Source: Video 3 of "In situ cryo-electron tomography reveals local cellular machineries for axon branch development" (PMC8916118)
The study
The authors use cryo-electron tomography of cultured mouse embryonic neurons to look at the cytoskeleton and organelles at axon branches and in unbranched axon, with light microscopy of living neurons as a complement.

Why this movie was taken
It is the live-imaging part, following mitochondria in whole neurons. Cells are primary mouse hippocampal neurons (embryos at E15.5), 4 days in culture, with no treatment described other than the dye. Red is MitoTracker Red CMXRos, marking mitochondria; grey is differential interference contrast, showing cell outlines. Zeiss 880 confocal with AiryScan, 37°C. Panel A (left) shows axon shafts and branches; dashed boxes (i), (ii) and (iii) are enlarged in the middle column. Panel B (right) shows a cell body and dendrites. The stated interval is 10 s. The printed clocks differ: A runs from 00:00 to 20:20, apparently min:s, while B reads 02:23 in the last frame; why they differ is not explained. Scale bars 5 µm.

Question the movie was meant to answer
Where are mitochondria found in axons and dendrites, how do they behave over time, and how do their shapes and sizes compare between regions?

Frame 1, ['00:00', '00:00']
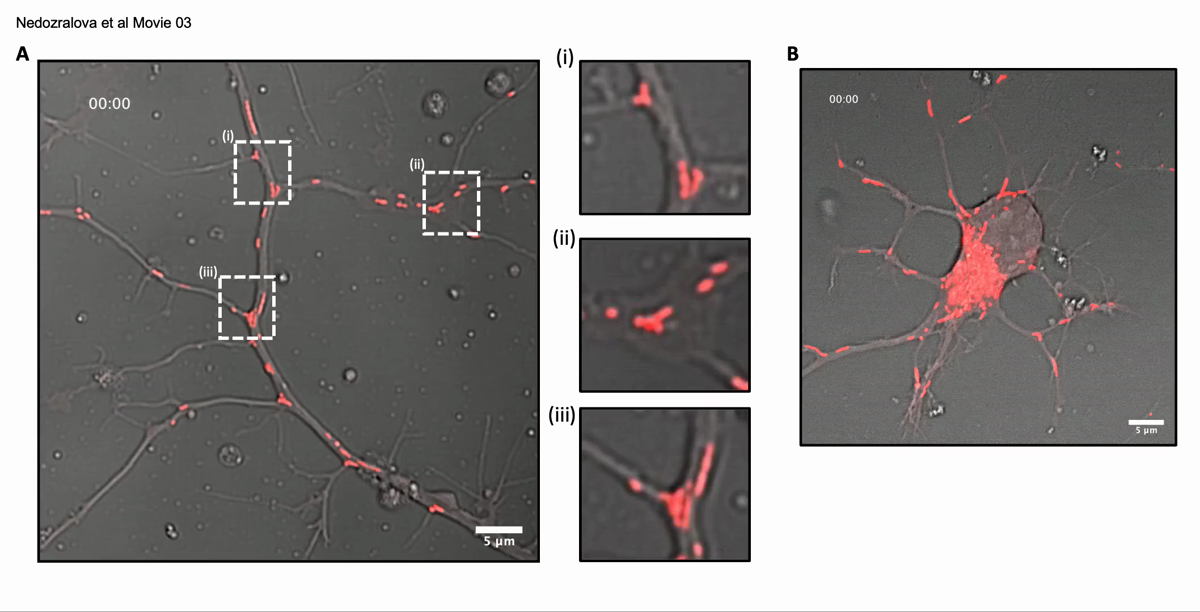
These young hippocampal neurons distribute their mitochondria through long, thin processes, where local supply of ATP and calcium buffering depends on where each organelle stops. In neurons generally, kinesin-1 and dynein, coupled through Miro and TRAK adaptors, carry mitochondria outward and back along microtubules, while anchors such as syntaphilin or actin-based tethers hold others in place. MitoTracker enters mitochondria driven by their membrane potential, so the labelled organelles were polarised when they took up the dye. The recording will test which ones travel, which stay, and whether branch points retain them.

At the start, the axon holds separate, mostly short rods, with long stretches of shaft and many fine side branches empty. Several branch points are occupied: in (i) and (iii) mitochondria gather where the processes join, and in (ii) a forked profile sits at the split with short rods beyond it. That fork could be one branched mitochondrion or several overlapping ones, which this resolution may not separate. The cell body instead packs a dense mass beside the mitochondria-free nucleus, and its dendrites contain rods, some longer than the typical axonal ones. A single frame cannot say whether the branch-point mitochondria are anchored or merely passing through.

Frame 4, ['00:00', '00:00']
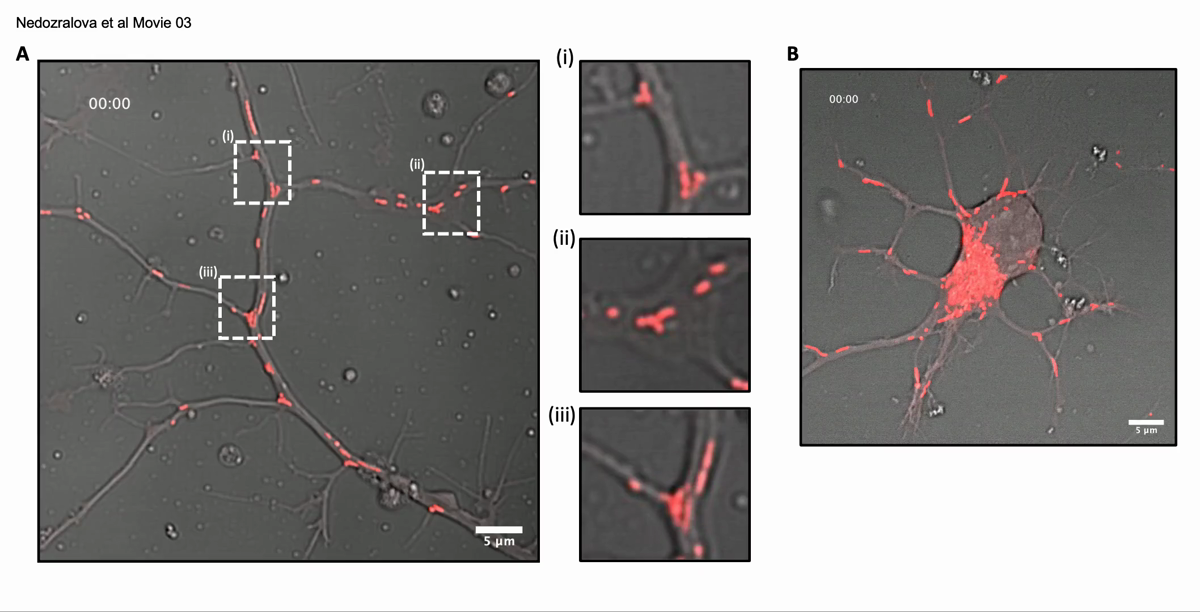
The mitochondria have not moved, but neither clock has advanced, so this is still the starting moment and their stillness is not yet evidence of anchoring. A mitochondrion driven by kinesin or dynein typically covers several micrometres in ten seconds, so the first real time steps should begin to separate travelling organelles from held ones.

The fork at branch point (ii) keeps its short stem and two arms, and the rods in (i) and (iii) keep the same arrangement. The slight differences in their outlines are image compression, not fission, fusion or a change in membrane potential. The long profile running along the shaft in (iii) is uneven along its length, so it may be several short mitochondria lined up end to end rather than one long one.

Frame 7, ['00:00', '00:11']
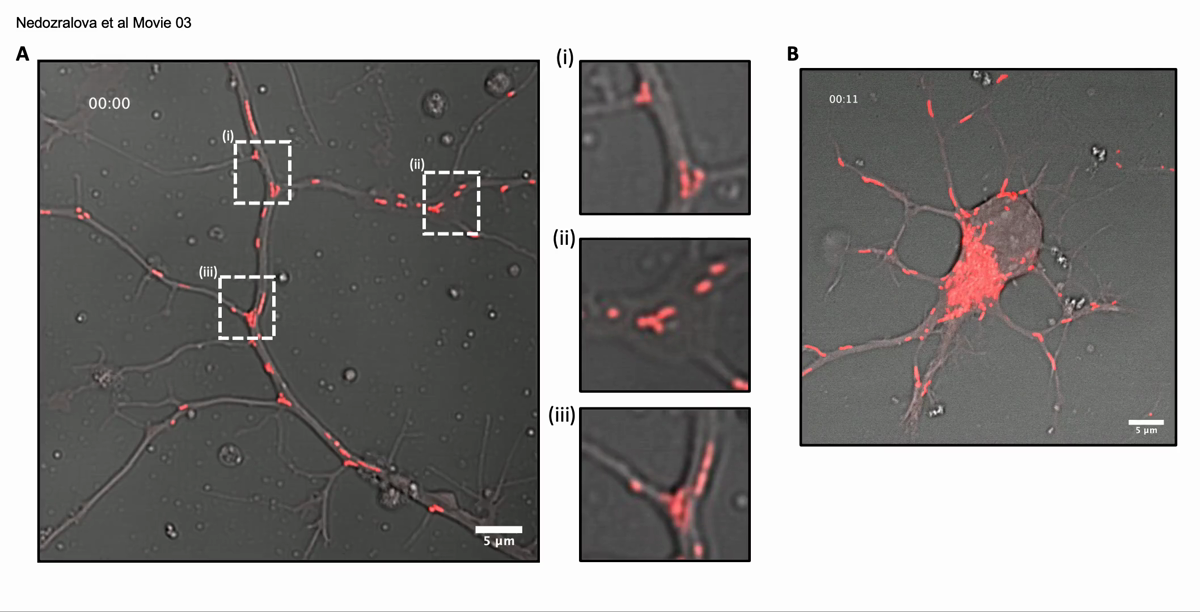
Over its first real time step, 11 s, the cell body and its dendrites keep most of their mitochondria in place, but at least two change position enough to suggest transport. In the long, thick process a rod appears in one arm of the outer fork, where there was none; it probably ran in along the process or from beyond the field. In the lower right dendrite the outer of two rods shifts about 1 µm toward the soma. A mitochondrion on an uninterrupted kinesin or dynein run could cover several micrometres in this time, yet most other rods in the dendrites and near their branch points reappear in almost the same positions. These are therefore paused or held at this moment, though 11 s cannot tell a brief pause from stable anchoring.

The dense mass beside the nucleus also persists, but its organelles overlap so heavily that exchange or movement inside it would be hidden. The axon clock still reads 00:00, so its unchanged branch-point mitochondria say nothing yet about retention there, or about how axonal and dendritic mobility compare.

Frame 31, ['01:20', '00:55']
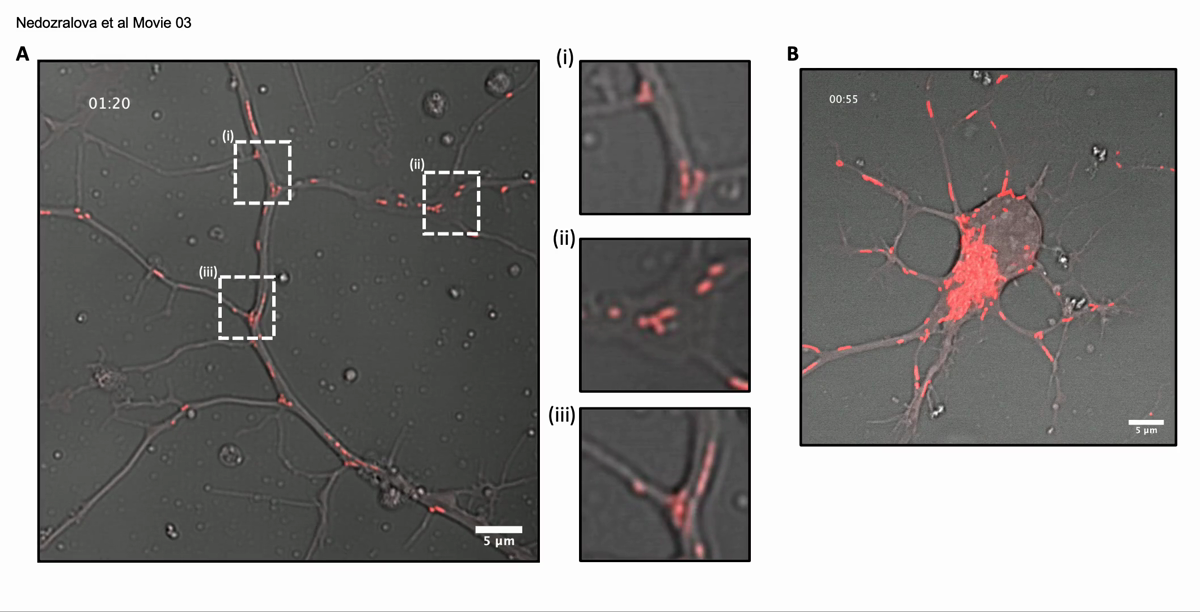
The axon is sprouting at a branch point that already holds mitochondria. On the side branch that joins the shaft at (iii), a thin stub stands beside three mitochondria; it stays about 3.5 µm long until 00:40, then lengthens to nearly 7 µm by 01:20, roughly 5 µm/min, probably by actin assembly. The three mitochondria stay at its base and none visibly enters. Over the same 80 s the groups in (i) and (iii) and the fork in (ii), including the two rods beyond it, also keep their places, so they are at least in long pauses. Most shaft mitochondria stay too, although one faint rod on the sprouting side branch shifts about 2 µm and returns. The axonal signal falls by about half without general rearrangement, more likely from bleaching than depolarisation.

In the soma, one small mitochondrion runs about 5 µm outward along a fine process above the nucleus in a single 11 s step (00:44 to 00:55), a speed typical of motor transport. Most others persist, with short moves: a rod at the base of the long upper process projects further outward, and another becomes prominent at the outer fork of the long, thick process. Fine protrusions extend and withdraw at a dendritic branch point while mitochondria there barely shift, so the cell's edge remodels faster than most organelles redistribute.

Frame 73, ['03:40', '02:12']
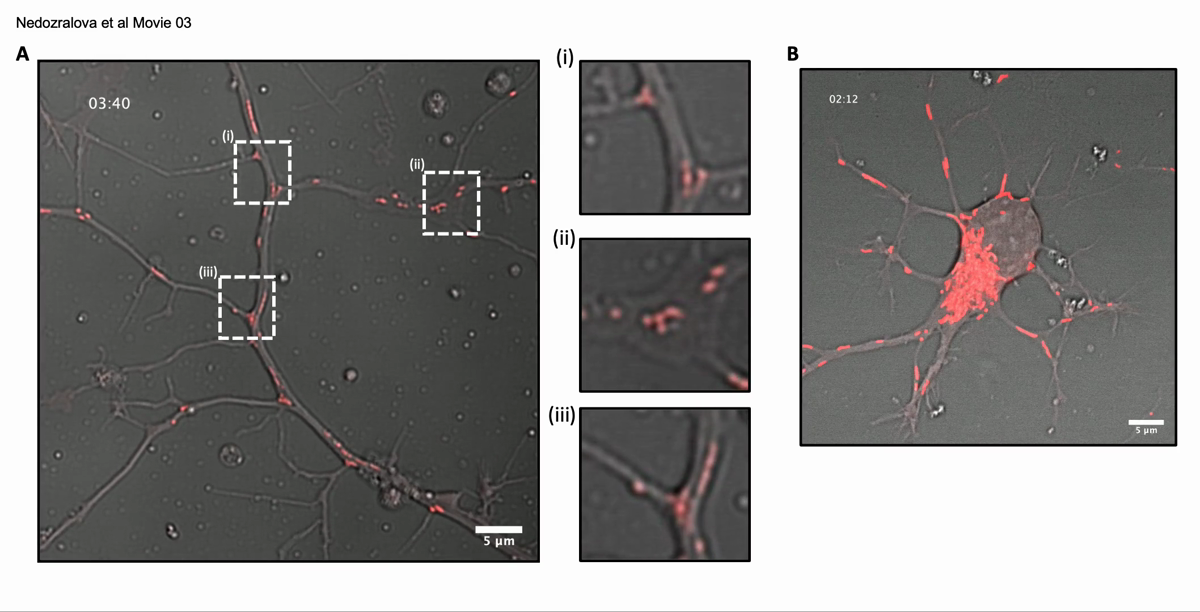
Mitochondria now travel in both directions in the processes of the cell body. In the fine process above the nucleus, a rod that had stayed put runs inward, about 3 µm between 01:50 and 02:01, to the junction with the long upper process; by 02:12 it lies against a rod that has been creeping outward from the soma. Dynein, or microtubules of mixed polarity, would explain the inward run; contact and fusion look alike here. In the long, thick process, rods change places within successive 11 s steps, fast enough for motor-driven runs, though sampling is too coarse to identify individuals with certainty. In the lower right dendrite, rods on either side of a branch point touch at 01:17–01:28 and separate again, while most other dendritic rods hold position. At the branch beside the cell body, filopodia lengthen and shorten around mitochondria that barely move.

In the axon, the new sprout meets a neighbouring process from about 01:40 and the contact thickens, with the three mitochondria still at its base. The faint rod on that side branch comes to lie against its neighbour by 01:40. The branch-point groups persist for another 140 s, which favours sustained retention. The fork in (ii) looks increasingly knobbly while the rods beyond it stay, which suits several touching mitochondria, although fission or small rotations could look the same.

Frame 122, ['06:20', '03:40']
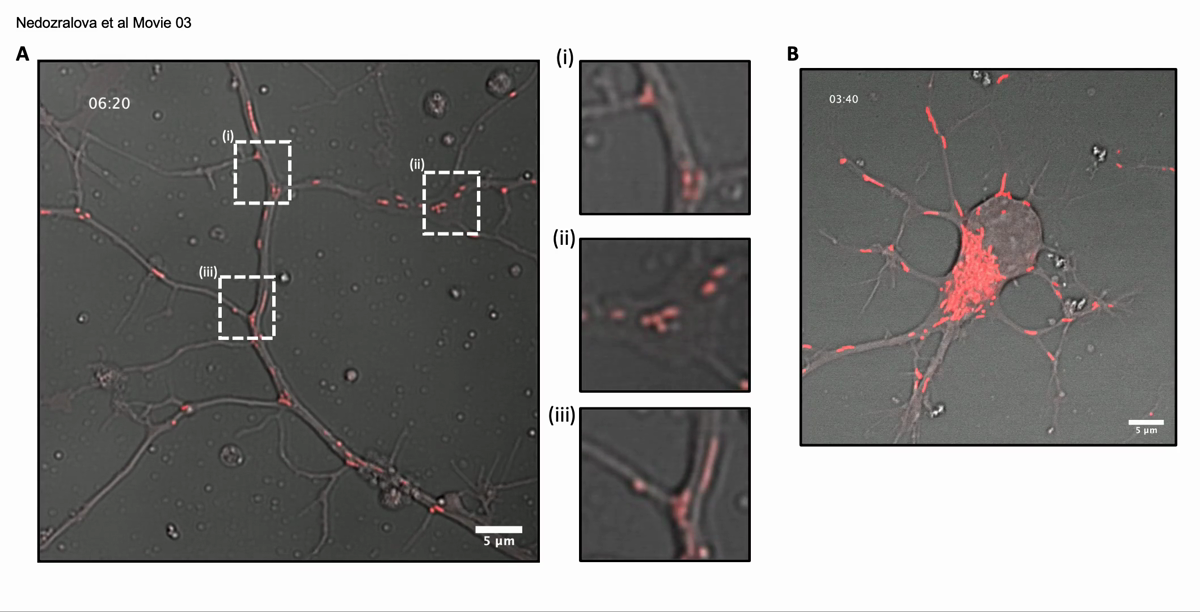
The neuron moves mitochondria within its processes at very different rates. A rod appears in the base of the upper left dendrite within one 11 s step; it was probably the one lying against the soma, and it then parks for the remaining 77 s. The pair in the long upper process creeps outward about 4 µm from 02:12 to 03:07, under 0.1 µm/s, far slower than an uninterrupted kinesin run, and touches a distal rod by 03:18. In the long, thick process, the rod in the outer fork's arm is replaced by one of similar size on the soma side of the fork by 02:23, so it probably ran back inward, while another small rod moves outward and docks against a parked one by 03:29. In the lower right dendrite, the rod beyond the branch point links up with its neighbour at 02:23 and by 02:34 is only half its former 3 µm. Fission, or the departure of one of two end-to-end organelles, would explain this.

The axon puts out a second connection. From the base of a short stub beyond (ii), where a mitochondrion sits, a thin process lengthens from 04:00 and reaches the neighbouring branch by about 05:00. The mitochondrion stays at the base. Branch-point groups persist for another 160 s, though those in (iii) stretch along the shaft, so retention tolerates jostling.

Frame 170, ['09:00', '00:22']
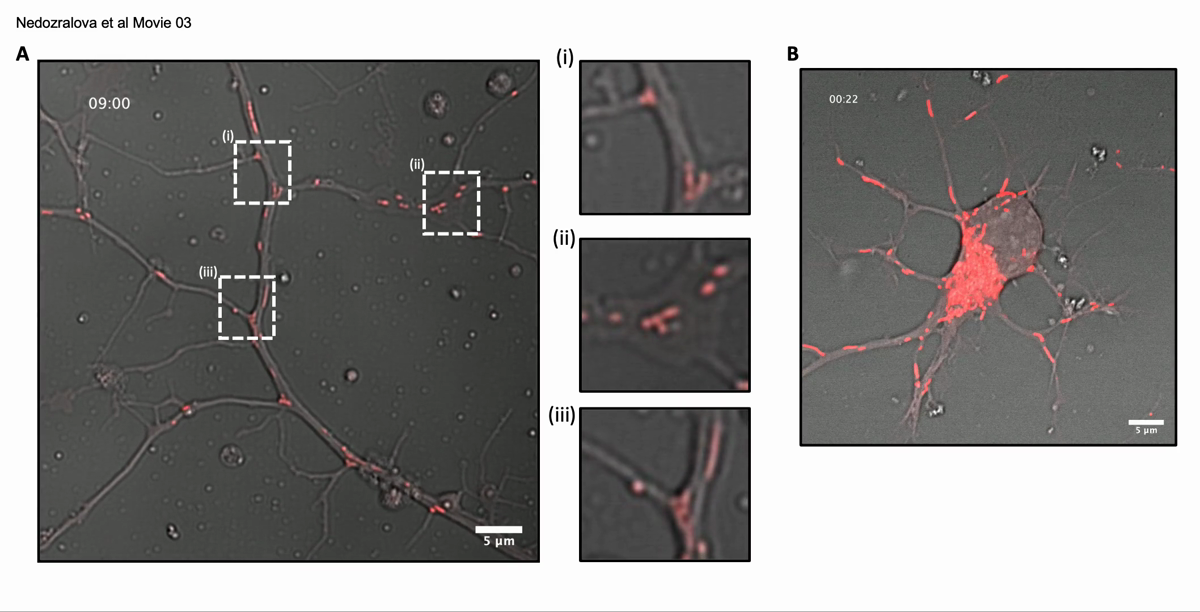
The axon lets other bodies pass its branch-point mitochondria without losing them. Between about 06:50 and 08:00, round bodies without MitoTracker move through branch (ii) past the cluster toward the main shaft; they may be large endosomes or autophagosomes. As they pass, the cluster parts into an outer and an inner piece (07:20–07:40), then closes into the same fork by 08:20. It therefore holds at least two separable mitochondria, so the returning fork needs no fission or fusion. The lower group in (i) opens from a compact cluster to a V, (iii) shifts slightly, and all three sites stay occupied through nine minutes.

The soma recording ends at 04:24 and restarts at 00:00. The abrupt return of the rod in the fine process above the nucleus, along with the brighter soma, is therefore a replay and not transport or repolarisation. Before the restart, one mitochondrion of the upper pair sits apart from the rest at 03:40–03:51 and rejoins by 04:02, which argues against stable fusion, and the group then overlaps the distal rod by 04:13. Dendritic rods mostly held position for those 44 s, including the parked one. In the replayed first 22 s, the outer rod of the lower right dendrite moves about 2 µm toward the soma, closing on its neighbour, with no fusion resolved.

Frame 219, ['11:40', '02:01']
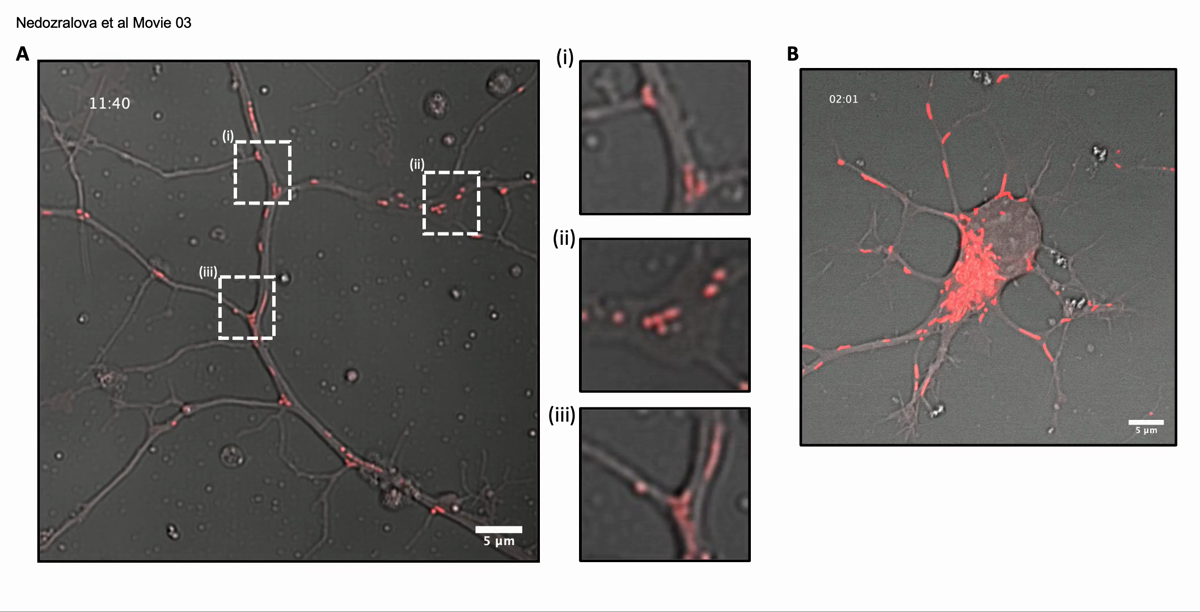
The axon keeps its branch points stocked for another 160 s, making nearly twelve minutes of retention, while its edge goes on remodelling. At the sprouting branch point on the side branch from (iii), a thin process reaches out on the opposite side of the axon, from about 4 to 6 µm, as its three mitochondria stay. It could be a sprout of this axon or the tip of the process that crosses there. At the upper site in (i), the mitochondrion lengthens along the shaft without leaving, probably by tilting or stretching. Cluster (ii) keeps its forked, knobbly outline and the two rods beyond it stay, as expected of touching organelles held together.

The soma is still replaying earlier time, so it adds no new behaviour but lets individual runs be compared. A small rod moves about 5 µm outward from the top of the nucleus in 11 s (00:44 to 00:55), and is then lost from view. In the long upper process, another rod creeps outward a few micrometres in over a minute. Between 01:50 and 02:01, the rod in the adjoining fine branch runs inward to the junction. Neighbouring mitochondria thus move in opposite directions at speeds that differ more than fivefold, which points to control of each organelle's motors rather than of the whole process.

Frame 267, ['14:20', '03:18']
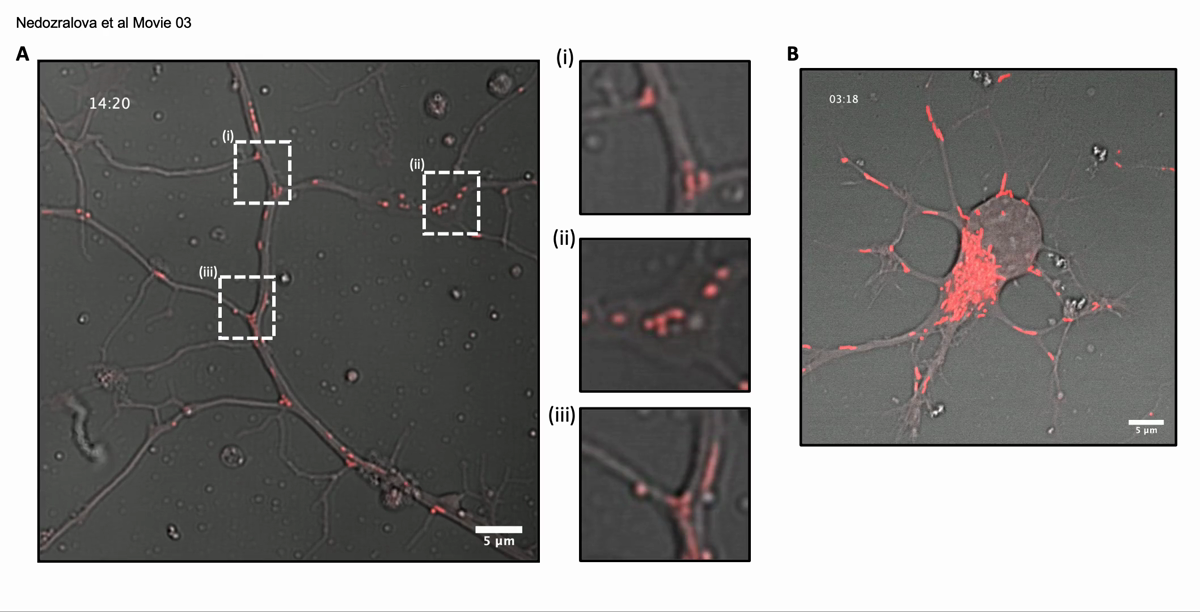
The soma is still replaying earlier time, and this pass shows what creeps outward above the nucleus: two mitochondria travelling together. The one that came inward to the junction meets the outward-moving rod between 02:01 and 02:12, and the pair slides between staggered (02:23) and side-by-side (02:34) arrangements while creeping about 4 µm outward, to touch the distal rod by 03:18. It looks looped around 02:56. Two organelles sliding along each other fit this better than completed fusion, though resolution leaves both possible. At about 0.08 µm/s, this is too slow for an uninterrupted motor run; intermittent pulling by opposing motors is my guess. By contrast, the rod entering the upper left dendrite moves within one step and then parks, so neighbouring processes differ in how their mitochondria move.

The axon keeps (i)–(iii) occupied for another 160 s, over fourteen minutes in all, while refractile bodies without MitoTracker move past them. One enters (ii) beside the outer rods at 12:40 and reaches the end of the fork by about 14:00, where it stops; another moves about 1 µm along the shaft at (iii) between 14:00 and 14:20. If they are endosomes or autophagosomes rather than debris, the microtubule tracks stay open beside the held mitochondria. The lower group in (i) and cluster (ii) look somewhat more beaded, consistent with small touching organelles rearranging locally.

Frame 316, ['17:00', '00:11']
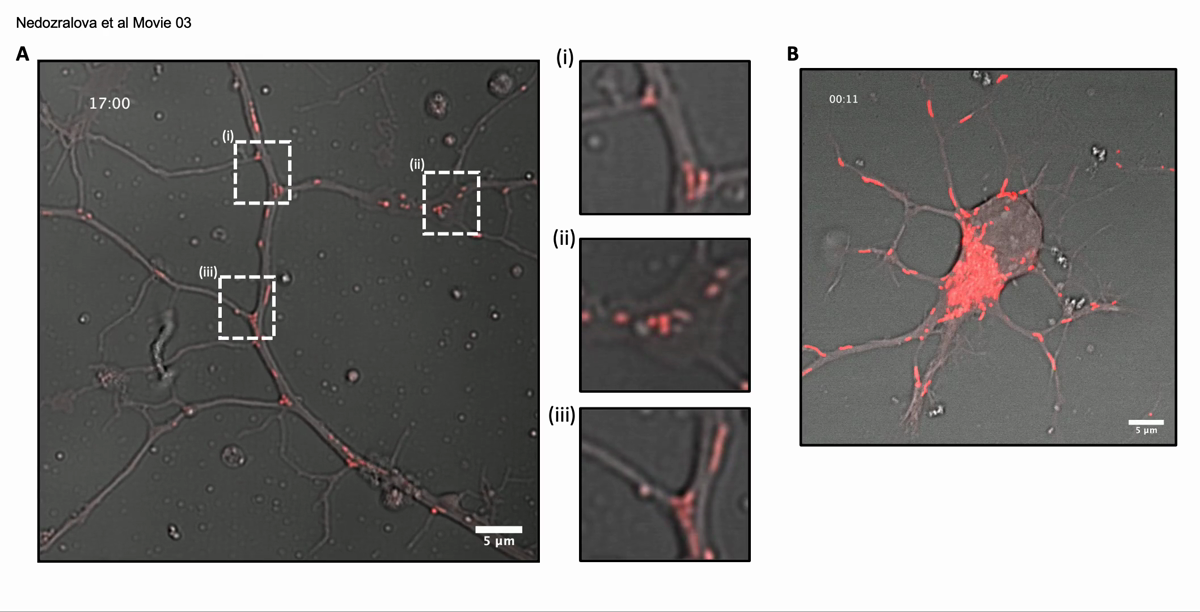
The axon still holds mitochondria at (i)–(iii) after another 160 s, seventeen minutes in all, while other bodies pass. The one in (iii) moves on past the junction by 14:50, about 2.5 µm in the 50 s since 14:00; the one waiting in (ii) crosses beneath the cluster within about half a minute around 16:40, toward the main shaft. In (ii) the outer arm stands apart from the inner pieces at 15:00, so the fork is not one rigid organelle. The arm then becomes much dimmer than its neighbour by 16:00. Even bleaching would not spare the neighbour, so either the arm tilted out of focus or that mitochondrion lost dye, perhaps with its potential. The lower cluster in (i) returns to two nearly parallel arms, a shape it has taken before, which suggests jostling on loose tethers.

Until its recording ends at 04:24, the soma shows the upper pair reaching the distal rod. At 03:40 one partner lies end to end with the distal rod and the other sits apart, a short way back toward the soma; it rejoins by 04:02, and by 04:13 the chain shortens as an organelle slides alongside the distal rod. That separation argues against stable fusion. The rod in the upper left dendrite stays parked throughout. After 04:24 the soma replays its start; the returning rods and stronger signal are not new transport or repolarisation.

